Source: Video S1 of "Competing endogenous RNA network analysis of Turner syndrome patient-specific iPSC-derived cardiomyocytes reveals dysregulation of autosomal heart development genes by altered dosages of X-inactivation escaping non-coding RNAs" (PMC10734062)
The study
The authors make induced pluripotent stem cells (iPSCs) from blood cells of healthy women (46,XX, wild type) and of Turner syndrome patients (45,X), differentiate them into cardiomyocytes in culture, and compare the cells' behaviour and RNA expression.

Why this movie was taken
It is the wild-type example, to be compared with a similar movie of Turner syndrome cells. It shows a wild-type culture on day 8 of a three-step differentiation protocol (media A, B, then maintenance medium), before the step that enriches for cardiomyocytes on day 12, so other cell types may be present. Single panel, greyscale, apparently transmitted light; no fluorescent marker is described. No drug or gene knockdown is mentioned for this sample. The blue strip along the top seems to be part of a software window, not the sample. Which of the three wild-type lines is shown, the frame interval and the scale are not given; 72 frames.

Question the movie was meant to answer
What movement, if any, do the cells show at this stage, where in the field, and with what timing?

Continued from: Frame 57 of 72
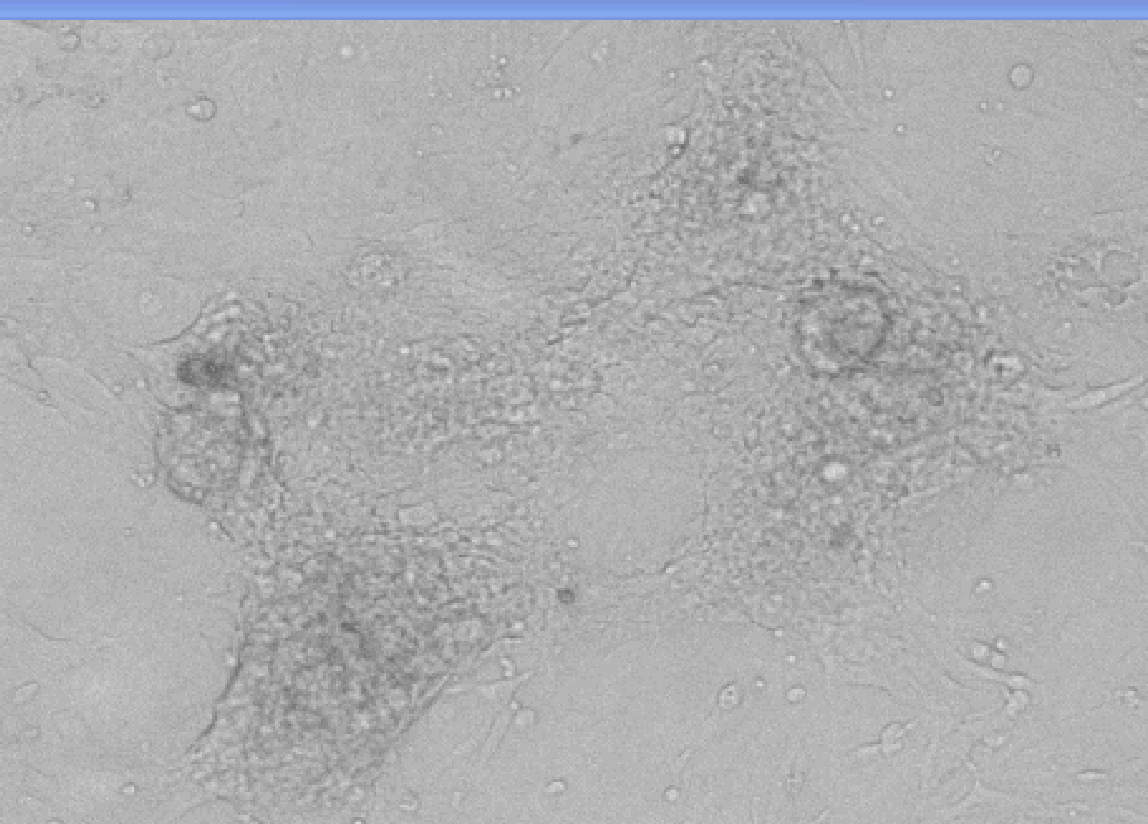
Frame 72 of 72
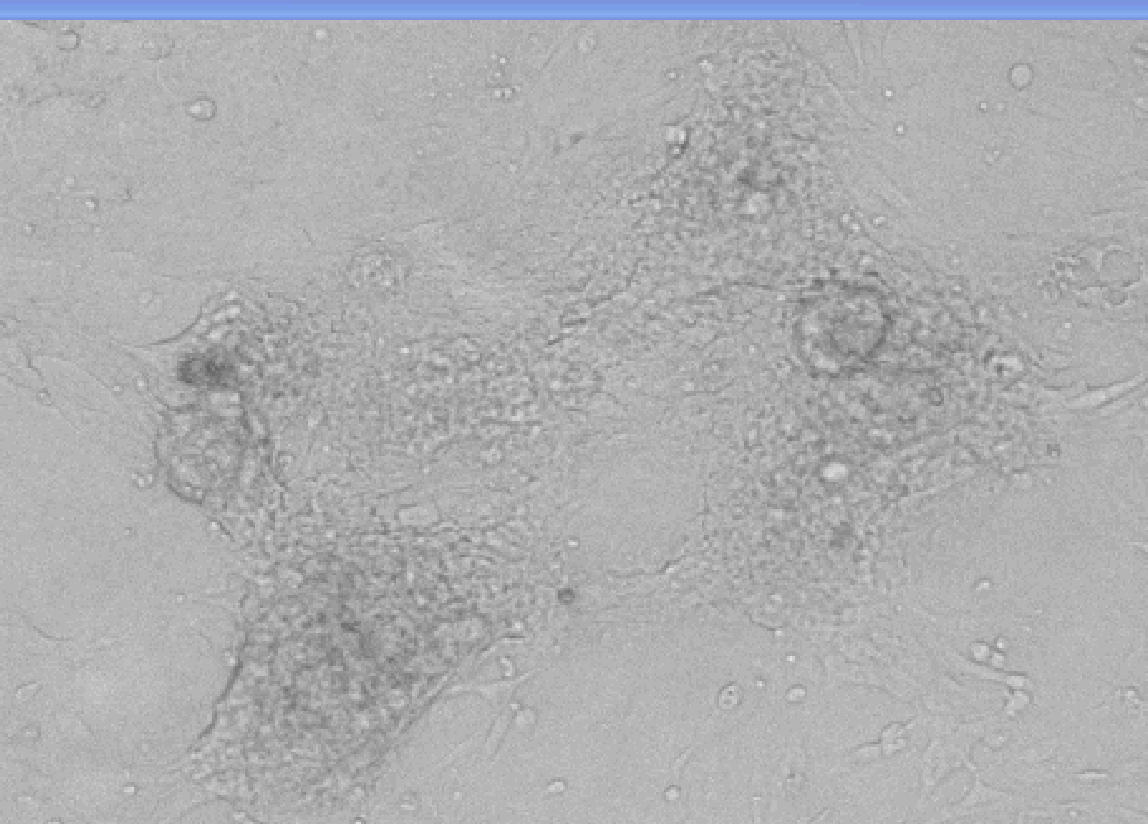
The network beats twice more, at frames 61 and 62 and at frames 69 and 70, and ends the movie in diastole with its starting shape. In both beats the clump and the far tip of the mound patch are farthest in at the first frame, and the lower patch is displaced most at the second. The clump, the rectangular cell above the lower patch and the rimmed mound all travel with the beat, so the changing grain inside the lower patch is real tissue movement shared across the network. The patches clearly beat together, whether coupled electrically, mechanically or both.

The outer corner of the lower patch is now pulled outward late, at frames 62 and 70, as the clump recovers. The same tug led the beat in several earlier cycles and coincided with it at frame 53, so it has slipped from before the network's beat to after it. Probably neighbouring contractile tissue at or past the field's edge beats at a slightly slower pace and is only loosely coupled through strands or non-cardiac cells. A shift of the pacemaker site remains possible. The last two intervals are about nine and eight frames, but without a frame interval they give no rate in beats per minute.

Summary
The culture is a connected network of thick patches, bridges and flatter cells that beats as one unit. Eight times, at about frames 7, 17, 26, 35, 44–45, 53, 61–62 and 69–70, the patches are drawn toward the middle of the network and spring back to the same resting shape within about two to four frames. The rimmed mound shifts by about a twentieth of its own width at each beat. The dense clump, the lower patch and the patch beyond the mound move too, in directions that converge. Nearby flat cells are drawn along slightly; flat cells farther off are not.

In stem-cell cardiomyocytes generally, pacemaker depolarisation triggers calcium entry and store release, sarcomeres shorten, and calcium removal with elastic recoil restores length. The movement fits that cycle. As a beat begins, the lower and mound patches each draw in on themselves by about one percent, so both probably contain active cells, while anchored, partly non-cardiac tissue supplies load and recoil. Calcium, voltage and cell identity are not shown here.

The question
The movie answers most of it. The cells make rhythmic, reversible movements, almost certainly spontaneous beating, in every thick patch and bridge of the network. Beats come 8–10 frames apart (mean about 9) with quiet pauses between. Within a beat the dense clump and the far tip of the mound patch move and recover first; the lower patch and the patch beyond the mound reach their peak later. An image refresh cannot explain this, because the shifts have consistent directions and sizes that repeat from beat to beat while distant flat areas stay still. The rate in beats per minute and the path of the electrical wave remain unknown. The order of contraction need not follow the order of excitation [PMC7511828].

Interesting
First, the outer corner of the lower patch is pulled outward, away from the network, at a changing moment: about two frames before the beat at frames 5, 15 (faintly) and 24, just before it at frame 43, apparently together with it at frame 53, and late in it at frames 62 and 70. This could be separate contractile tissue at or beyond the field's edge, beating slightly slower and only loosely coupled. Cardiomyocyte groups joined by fibroblasts conduct more slowly and sometimes lose synchrony [PMC3123623]. A pacemaker that moved is the main alternative. I am confident in the movement, moderately in the cause. A wider field with fast calcium imaging would test it.

Second, the patches share one rhythm. The bridges may carry excitation through gap junctions, or stretch may help entrain neighbours. Confidence in the shared timing is high, in the mechanism low. A gap-junction blocker or a cut bridge, with calcium imaging, would separate these.

Third, the intervals run unevenly from about 10 frames toward 8, with longer ones in between. Warming could do this, since beating rate rises with temperature [PMC10098744], but so could ordinary beat-to-beat variation or uneven capture. In the paper's other movies the interval shortens in a control wild-type culture, stays near 11 frames in one Turner culture and lengthens in two others, so no common trend explains it. Confidence is low; a longer, timestamped recording at controlled temperature would test it, and would be needed before comparing Turner and wild-type rates.

